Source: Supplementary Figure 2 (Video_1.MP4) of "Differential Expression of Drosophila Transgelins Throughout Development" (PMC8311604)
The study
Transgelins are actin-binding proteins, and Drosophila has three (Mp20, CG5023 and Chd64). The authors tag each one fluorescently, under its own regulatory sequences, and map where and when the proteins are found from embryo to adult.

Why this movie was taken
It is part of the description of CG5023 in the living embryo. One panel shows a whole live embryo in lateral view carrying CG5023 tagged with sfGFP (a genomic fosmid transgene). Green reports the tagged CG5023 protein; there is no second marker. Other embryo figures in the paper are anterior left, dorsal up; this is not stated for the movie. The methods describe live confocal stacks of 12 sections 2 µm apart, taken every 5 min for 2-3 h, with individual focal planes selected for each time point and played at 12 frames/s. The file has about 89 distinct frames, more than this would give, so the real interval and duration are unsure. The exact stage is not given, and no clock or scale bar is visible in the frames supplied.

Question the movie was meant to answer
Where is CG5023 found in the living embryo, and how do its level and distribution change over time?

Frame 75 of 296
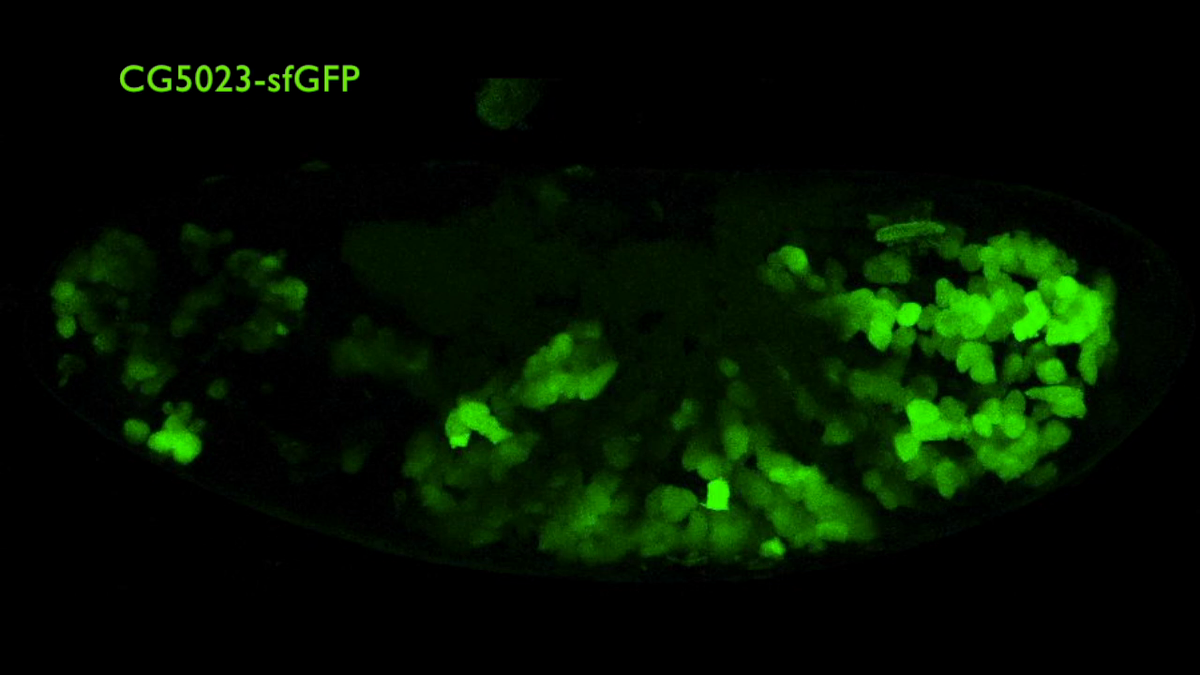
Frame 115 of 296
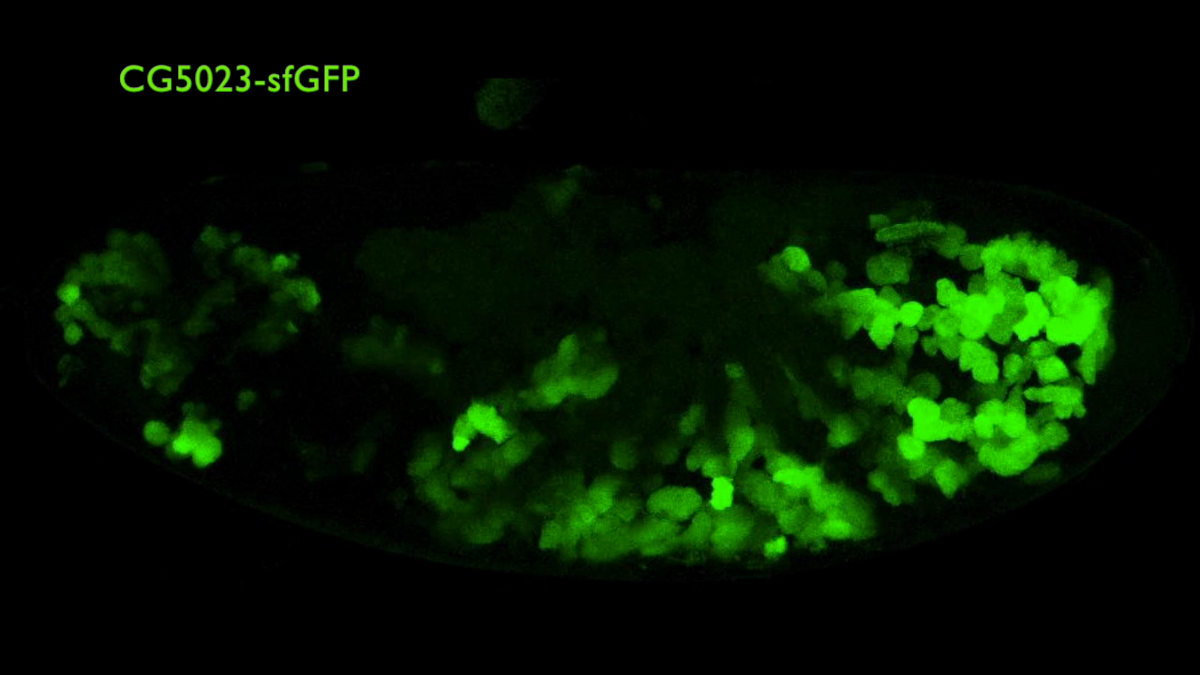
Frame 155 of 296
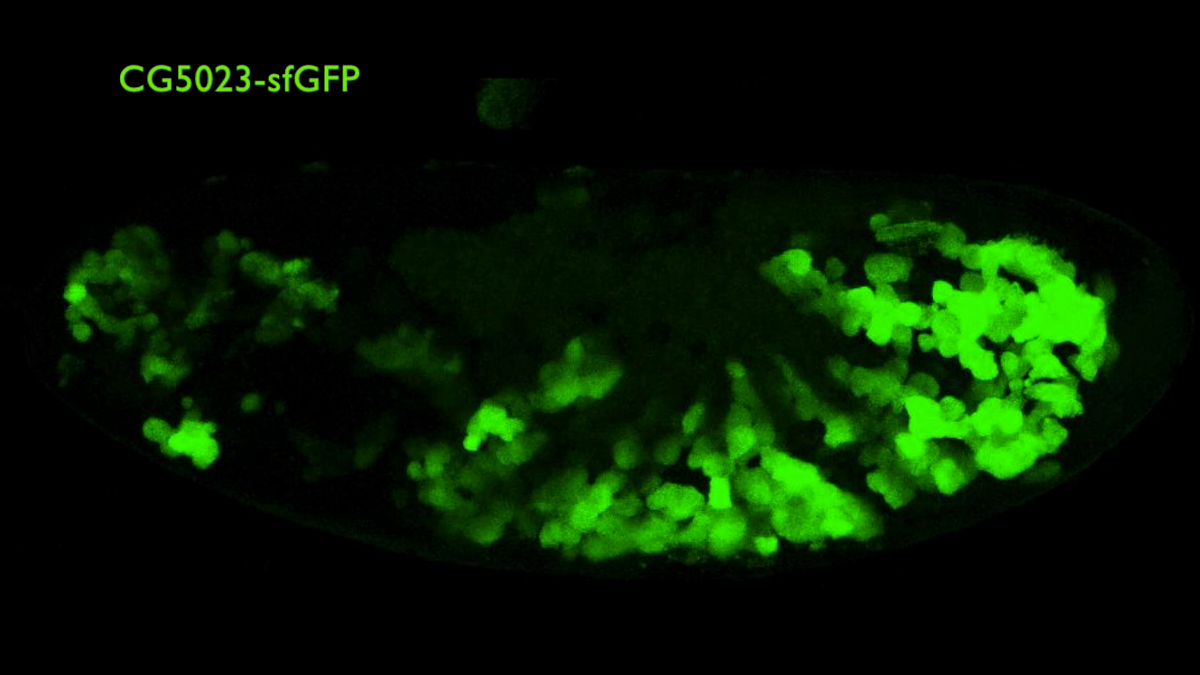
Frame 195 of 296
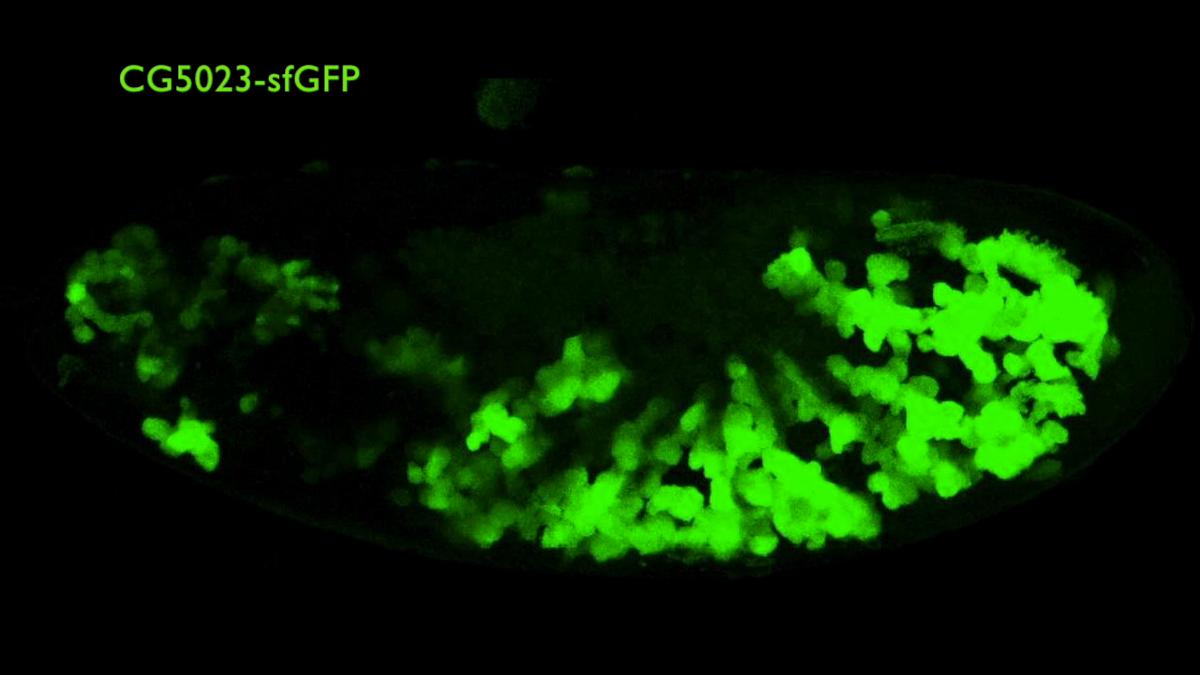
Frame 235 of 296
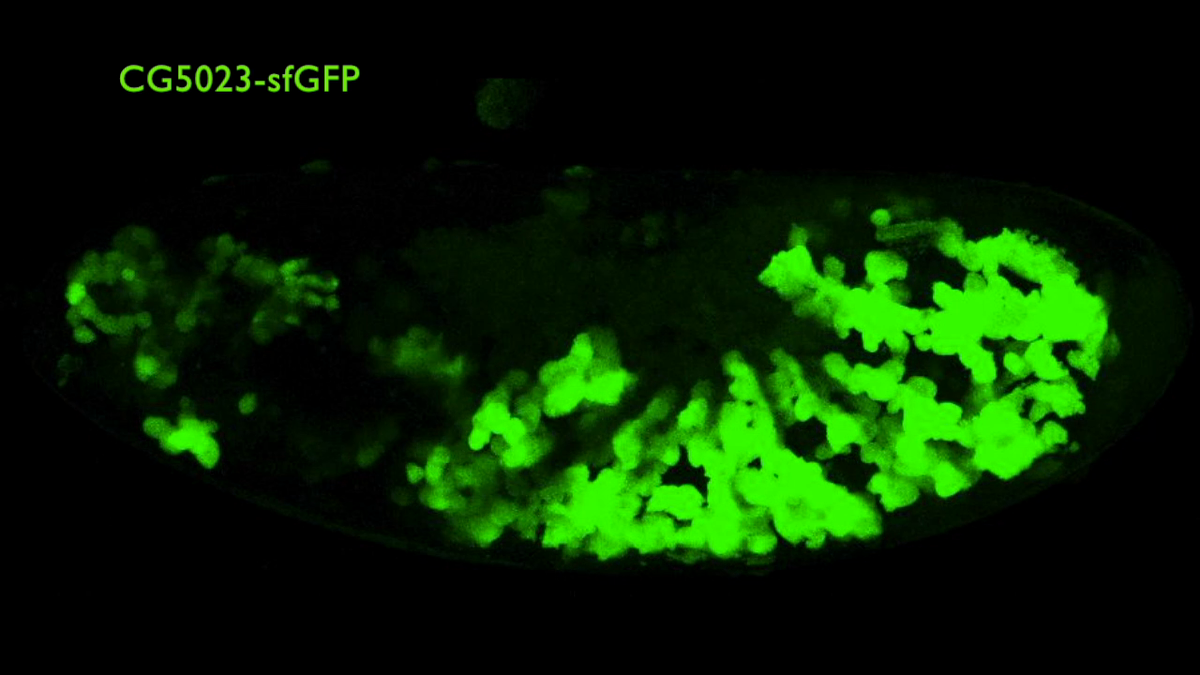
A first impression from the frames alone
Neighbouring processes each carry a distinct, often brighter dorsal tip before the shaft fills, and the tips lie along one arc. Seen: the central process has a small rounded dorsal knob brighter than the dim stretch beneath it. The next process toward the posterior ends in a fine bright point (clearest at frames 76-118), and the one behind that has a small rounded end spot. The ends keep nearly the same dorsal level while the shafts fill. The knobs look smaller than the ventral cell bodies. Earlier notes treated one knob as an end cell and did not consider the repeat. Established: growing embryonic myotubes have specialised actin-rich leading ends, and segmentally repeated cells occur at similar dorsal levels. Inference: CG5023 may be enriched at myotube tips, or a repeated early-expressing cell may mark each dorsal end. Local enrichment would be notable for a protein that otherwise looks diffuse.

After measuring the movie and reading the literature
Bright dorsal ends are probably separate muscle-forming cells
Three bright spots at the upper ends of forming muscle columns in one fly embryo are real, but two of the three look like small separate cells that already carry the muscle protein, rather than protein gathered at a growing tip; no marker in the movie can prove this.

As the fly embryo retracts its germ band, myoblasts switch on the actin-binding protein CG5023 and later fuse into muscles. The first reader saw bright dorsal ends on three columns and proposed protein at growing tips, or a repeated cell at each end. The tests that would decide, a membrane or nuclear marker, a free fluorophore and the full depth, cannot be run on this movie.

The three ends are there, in one embryo, at one dorsal level. They are not alike. Two of three are rounded spots. The central one is present from frame 1, with 30 counts over a valley of 7; its contrast is about 3-4 fold to frame 81 along a following line, but 1.8-2.6 on a fixed line. The posterior one ends a row of cells and is always dimmer than its neighbour. The third is a streak that never exceeds 1.3 times its shaft and equals it at frames 48 and 65.

For the two rounded spots, small separate cells are the more likely reading, about 0.7. They are discrete before a continuous shaft is seen, and the stretch under the central one looks like stacked round units. Such contrast is not special to tips: 25 of 83, 28 of 94 and 28 of 88 other peaks match it at three time points. In the source paper, Figure 2D shows round spots dorsal to about 6 of 7 columns at stage 12, and the text says levels vary among myoblasts.

Several measurements pull the other way. Both spots are smaller than most detected cells, 16th-26th percentile. They moved 18 and 24 pixels posteriorly against 12-19 for tissue that is not at a tip. They brightened 2.0 and 1.9 fold over frames 51-161, less than two other cells at 2.6 and 3.3 and the shaft at 2.7. That means an early start with a slower rise, which an early cell allows but does not prove. Of two anterior columns, one has no such spot and one has a larger, lower one, so regular repetition is not shown.

What is seen: discrete bright ends and later filling. What is untested: whether each is a cell, which cell type, and why it is early. The streak may be focus, a thin end or brief enrichment.

The nearest opened work is the source itself. Actin-rich dorsal myotube tips are known from stage 15, later and in formed myotubes. Little is left as new: this is uneven switch-on among myoblasts, which the source already reports.

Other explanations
1. CG5023 enriched at actin-rich myotube tips. For: B is a streak along the process axis, above a darker gap; A and C are small and moved slightly further than tissue. Against: A and C are isolated before a continuous shaft is visible; A stays dimmer than the body beneath; B never exceeds 1.3 times its shaft and equals it at f48 and f65; same contrast in about 30% of non-tip peaks. About 0.1 for A and C, 0.2 for B. Untested: ratio to a free fluorophore.
2. Focus, slice position or thickness. For: single planes chosen from 2 µm steps; sharpness in a nearby region rose about 21% to f145 and then fell 42% by the end, though saturation and brightening affect that figure; B's width and edge steepness vary (FWHM 9-13 px). Against for A: present with a dark valley over f1-141 without jumps. About 0.15 for A and C, 0.45 for B. Untested: depth.
3. A specified, repeated cell type (dorsal founder, cardiac or visceral precursor). It is a narrower form of the best explanation, not exclusive of it. For: common dorsal level of 3 of 3 ends and Figure 2D's row. Against: P1 has no such spot and P2's is larger and lower. About 0.25. Untested: identity markers.
4. Noise, compression, display artefact. Rejected for f1-141 (A persists over about 40 distinct images, unsaturated). Saturation does contribute to the late flattening.

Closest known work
PMC8311604 (opened in passages, with Figures 1, 2, 10 and Supplementary Figure 1) is nearest: same protein and movie; unequal levels among myoblasts are stated and dorsal round spots are visible in 2D. Left as new: only the description of three ends in this movie and their timing.
PMC6127725 (opened in passages): GFP-actin filopodia and integrin at dorsal tips of lateral transverse myotubes, stages 15-17; same region, later stage, different proteins.
PMC8762229 (opened in passages): VL1 myotube protrusions from stage 13-14, membrane marker.
PMC7862658 (opened in passages): filopodia of pupal testis myotubes; different tissue.
PMC4805545 (opened in passages): tagged fosmid library; returned passages did not mention CG5023.
PMC10508689, PMC4169254 (search openings only): longitudinal visceral muscle precursors, a possible identity.

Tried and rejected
A first background box held cells and gave negative valleys; replaced. Half-height areas ran away after cells merged and for C at f61; those values are not used. The watershed comparison merged B and poorly separated A, so a line-based control on non-tip peaks was run instead. Phase correlation gives about 8 px trunk drift by f118, less than tracked cells, and is affected by brightening. Embryo length was judged by eye: column means gave a right edge near 1,190 px but no clear left edge. Dropped from the first draft: that tips brighten or move just like other cells, that B equals its shaft only from f115, and that both anterior processes lack a spot. Literature search found only the source as a direct match.

